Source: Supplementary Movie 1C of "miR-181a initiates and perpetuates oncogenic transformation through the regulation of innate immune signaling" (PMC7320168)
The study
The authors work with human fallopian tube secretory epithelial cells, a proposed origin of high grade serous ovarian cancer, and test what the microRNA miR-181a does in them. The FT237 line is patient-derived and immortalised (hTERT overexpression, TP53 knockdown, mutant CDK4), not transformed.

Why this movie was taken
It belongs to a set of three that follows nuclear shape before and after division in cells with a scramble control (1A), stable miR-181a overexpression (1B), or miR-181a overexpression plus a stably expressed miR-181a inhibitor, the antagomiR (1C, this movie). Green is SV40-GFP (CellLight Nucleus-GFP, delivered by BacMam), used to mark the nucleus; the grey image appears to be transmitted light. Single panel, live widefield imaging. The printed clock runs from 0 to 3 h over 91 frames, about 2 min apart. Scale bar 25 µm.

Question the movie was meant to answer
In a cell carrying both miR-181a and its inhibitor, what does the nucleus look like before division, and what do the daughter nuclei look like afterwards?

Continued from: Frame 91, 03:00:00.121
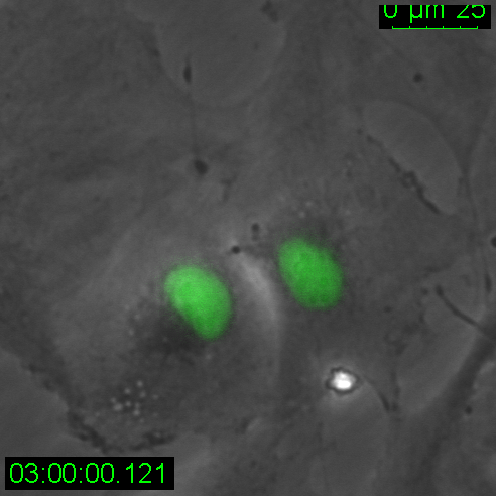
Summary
The nuclear envelope separates nucleus from cytoplasm, and importins concentrate SV40-GFP inside it, so the reporter tracks the barrier through mitosis. The cell kept one bounded nucleus, with dark bodies that were probably nucleoli. SV40-GFP began to fall from about 0:38 and had lost about a quarter of its nuclear level by 0:48, probably through leaking pores. The boundary and the dark bodies were both gone by about 0:58. The cell pulled in its margins, probably by actomyosin tension against adhesions that yielded one after another, and was a three-cornered mass at 1:12 and a compact oval by 1:36. A band across its long axis, seen in transmitted light and probably the metaphase plate, was replaced by two separated bands by 1:40, about 40 minutes after envelope breakdown. A furrow then divided the cell by about 1:46.

Both daughters respread from about 1:54. Soft SV40-GFP patches appeared at 1:54, were distinct by 2:00 and gained sharp edges by 2:06, showing resumed import behind working envelopes. The nuclei swelled only after that, and reached about 23 by 16 µm at 3:00 with help from flattening, while the daughters moved apart in early G1-like interphase.

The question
Before division, the cell had a single smooth, rounded nucleus about 24 by 22 µm, without evident lobes, blebs or micronuclei (0:00–0:48). Afterwards, each daughter had one sharply bounded nucleus of similar size: one a smooth oval, the other slightly bean-shaped, then egg-shaped, with an outer hollow never deeper than about 0.4 µm (2:16–3:00). Frames at 0:58–1:54 cannot be used for nuclear shape, and those around 2:00 are too soft to judge it.

The movie answers the descriptive question clearly for this cell, except for very small or import-deficient micronuclei. Its companions point the same way. The scramble cell (1A) had a rounded nucleus and gave one smooth daughter nucleus and one with a hollow of about 0.8 µm, later 0.4. The miR-181a cell (1B) started with a two-lobed nucleus and gave two daughters with several separate-looking lobes. This cell therefore resembles the control. The wider question is answered only partly: one cell per condition is compatible with antagomiR protection but cannot show rescue, and no movie reports miR-181a activity.

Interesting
1. The cell divided along the axis between its last two tethers. Retraction fibres may have oriented the spindle, although elongated cell shape alone could do so; in other cells, edge retraction during rounding correlates with the spindle axis (PMC4910015). I am moderately confident in the alignment, less in the cause. Micropatterned adhesion or laser cutting of fibres before anaphase, with labelled tubulin, would test this.

2. One daughter nucleus reformed with a slight hollow facing its former spindle pole, which persisted as the nucleus grew around it. Chromatin curving around the centrosome could leave it; viewing angle could exaggerate it. A deeper hollow in a control daughter suggests that such dents can occur without excess miR-181a. The dent is small but repeatable from frame to frame; its origin is unknown. Three-dimensional imaging of chromatin, lamins and centrosomes across all three conditions would test this.

3. A small body, possibly a midbody, was visible between the daughters from about 1:56 and stayed to the end, more than an hour after furrowing, while they spread apart. Abscission could be slow, or the cut remnant could have been retained. I am unsure of its identity. Labelled tubulin and CEP55 or CHMP4B, plus photobleaching one daughter to test cytoplasmic exchange, would decide.

